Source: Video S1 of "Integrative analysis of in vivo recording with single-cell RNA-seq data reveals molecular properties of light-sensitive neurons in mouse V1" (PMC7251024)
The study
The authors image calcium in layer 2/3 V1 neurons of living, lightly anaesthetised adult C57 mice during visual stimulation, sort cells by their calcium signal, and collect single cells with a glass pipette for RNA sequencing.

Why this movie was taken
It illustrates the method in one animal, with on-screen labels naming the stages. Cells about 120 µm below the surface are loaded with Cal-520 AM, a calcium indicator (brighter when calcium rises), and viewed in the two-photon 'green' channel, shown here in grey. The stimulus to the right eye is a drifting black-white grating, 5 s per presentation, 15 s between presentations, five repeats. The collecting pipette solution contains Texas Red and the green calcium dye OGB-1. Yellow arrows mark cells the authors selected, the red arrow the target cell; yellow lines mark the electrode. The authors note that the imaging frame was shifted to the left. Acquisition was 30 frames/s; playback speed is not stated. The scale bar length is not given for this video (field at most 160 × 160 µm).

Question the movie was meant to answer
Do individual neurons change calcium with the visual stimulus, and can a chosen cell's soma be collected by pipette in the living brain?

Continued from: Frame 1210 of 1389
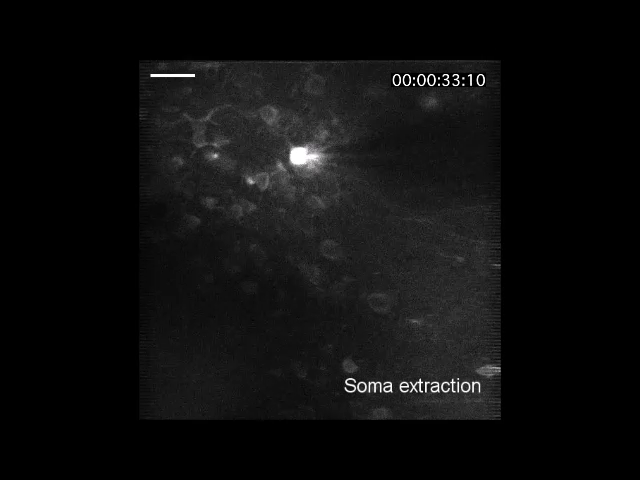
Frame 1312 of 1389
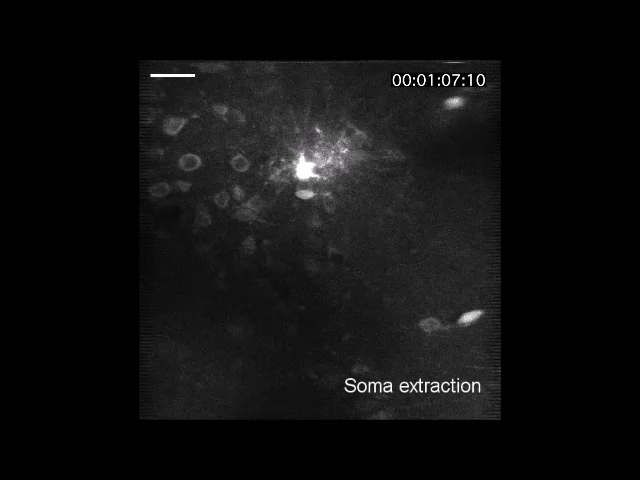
The target neuron fails to hold its dye, and its neighbours are affected. At about 34 s the glow spreads over the abutting soma, which more than doubles in brightness and then fades over some 10 s; bright spots and a soma farther off also flare and decay within seconds. Escaped dye, or calcium rising in cells exposed to leaked cytoplasm, could explain this. By 38 s the target's saturated soma has become a ragged, radiating haze with a dimmer centre, so the membrane no longer contained the dye, or suction drew cytoplasm into the pipette.

Between about 46 and 50 s a pear-shaped soma next to the target fills to saturation, joined to the haze by a thin neck; a fine neurite appears on the other side. It lies closest to the compact bright neighbour, while the abutting soma stays visible separately as a dim profile. That neighbour has probably taken up dye; the target pulled aside is less likely. If so, the sample could contain RNA from two cells.

From about 52 to 63 s the haze draws out more than a soma's width into a taper pointing at the pipette, as expected if contents or membrane follow the tip. In the last several seconds most outlines change, so imaging depth has shifted.

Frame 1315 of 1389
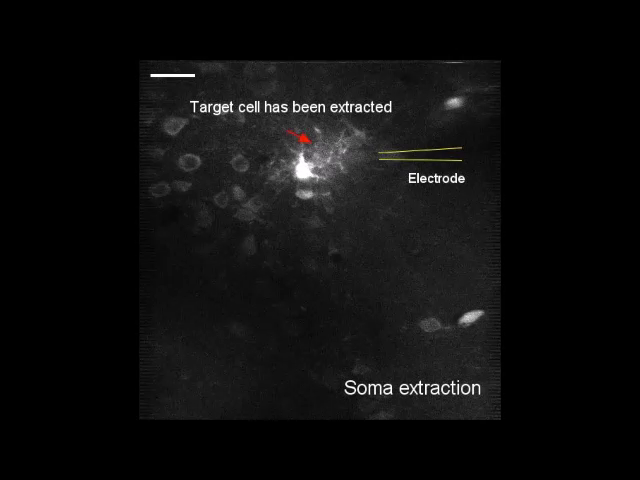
The target neuron's soma is no longer visible at the arrowed site, where only granular haze and fine branched strands remain; the authors now label it as extracted. The marked electrode lies well to the side of that site, so the pipette has probably been withdrawn with the soma's contents. No soma is visible in the electrode, however, and the recent depth shift means absence from this section is not full proof.

The bright, irregular body lies apart from both the electrode and the arrow. It has a tapering upper process and a thin side process and sits just above a slit-like soma. The compact bright neighbour of the target had the same two processes and the same slit-like cell beneath it in the deeper sections of the stimulation recording, so it is most likely that neighbour, now loaded with OGB-1 through a damaged membrane. RNA contamination therefore remains possible. Whether it is a neuron or an astrocyte is unclear, since AM dyes load both. The fine strands may be neurites or glial processes holding dye, or dye lying between cells.

Surrounding somata keep their arrangement, so damage looks local. The clock is gone, so small brightness differences cannot be timed as calcium changes.

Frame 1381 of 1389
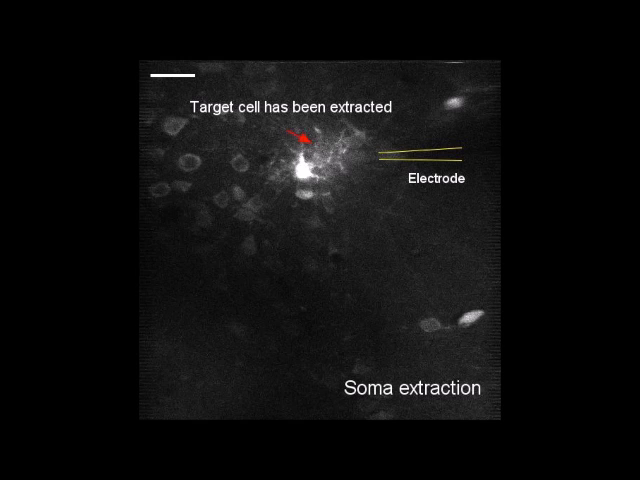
V1 shows no biological change here: the bright dye-filled cell, the branched strands and all surrounding somata remain the same, probably because the movie is holding one image for labelling. It cannot show whether dye is being retained, calcium is changing or damaged membranes are resealing.

The held view shows a faint haze between the electrode markers, probably residual OGB-1 at the tip, but no outline of a collected soma. This fits cell contents drawn up the pipette or diluted in its solution, but does not prove it. At the arrowed site, the target's ring is still missing.

Together, the evidence for a visual response in the target is good, since it brightened during four of five gratings in step with the surrounding neuropil, and its opening at the pipette is well supported. Extraction is likely, but its completeness and purity are unproven: the bright body is most likely the compact neighbour, damaged during collection, and only the RNA could test whether its contents were taken too.

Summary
Layer 2/3 neurons of V1 admit calcium when they spike and then clear it, so Cal-520 in their somata rises and falls with firing. Five gratings began near 5, 25, 45, 65 and 85 s. Each raised calcium in the neuropil across the field by about 10–20%, while a scattered subset of somata rose further, by about 20–110%. The upper neuron of an arrowed pair brightened during all five; its lower partner, the later target, during the second to fifth; the uppermost arrowed soma during the first three. Responses began 1.5–4 s after onset, usually started to fall before the bars stopped, and halved within 1–2 s. The cortex also moved between depths about every 2 s, changing cell outlines.

In a separate recording, a jet of pipette solution reached the target at about 12 s, but its dark nucleus persisted. The tip reached the cell by about 22 s and puffed again at 25 s; the target brightened between 31 and 32 s and saturated within the next second, probably because its membrane broke and OGB-1 entered. By 38 s the soma had given way to ragged haze, and the abutting soma had flared briefly. Between 46 and 50 s the compact bright neighbour probably filled with dye. The haze then stretched toward the pipette, and the final view shows no soma at the target site.

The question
The movie answers the first half well. Individual neurons change calcium with the stimulus: the pair is dim before the third grating, peaks just before frame 559, is dim again by frame 706, and rises during the fifth while its neighbours hold their outlines (frames 910–958). The field-wide rise with every grating, and its absence from the later part of every gap, makes visual drive much more likely than chance. A shared event in the first second, before any grating, shows that the cells can also fire spontaneously, and one stimulus cannot show tuning.

For collection, contact and probable membrane opening are well supported (frames 1207–1210), and the soma is missing in frames 1315–1381. However, the depth shifted, no soma is visible in the pipette, and a second cell probably filled with dye. Removal is likely; completeness and purity are unproven.

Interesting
1. Latency varied from about 1.5 to 4 s, and somata and neuropil were early or late together. The grating may trigger a network burst whose timing depends on the anaesthetised state, as slow-wave states do elsewhere (PMC9722264). In a patched neuron from the authors' companion movie, each grating brought a depolarised period with a few spikes, which fits. Confidence is high for the variability, moderate for the cause. Local field potential recording, many trials and blank trials would test it.

2. The target's upper partner, the most reliable visual responder, brightened with the first jet of pipette solution, faded over about 7 s, and brightened again with the second. Pressure or potassium may reversibly raise its calcium, which could alter cells before collection. Confidence is moderate, because depth shifts could contribute. Puffs of matched solutions with a red volume marker and z-stacks would test it.

3. The final bright body has the upper and side processes of the compact bright neighbour seen during stimulation, and sits above the same slit-like soma. It was probably opened or loaded alongside the target, and may be a neuron or an astrocyte. Confidence is moderate for the match, low for the cell type. Texas Red z-stacks, sparse cell-type labels and a check of the RNA for mixed transcripts would help.

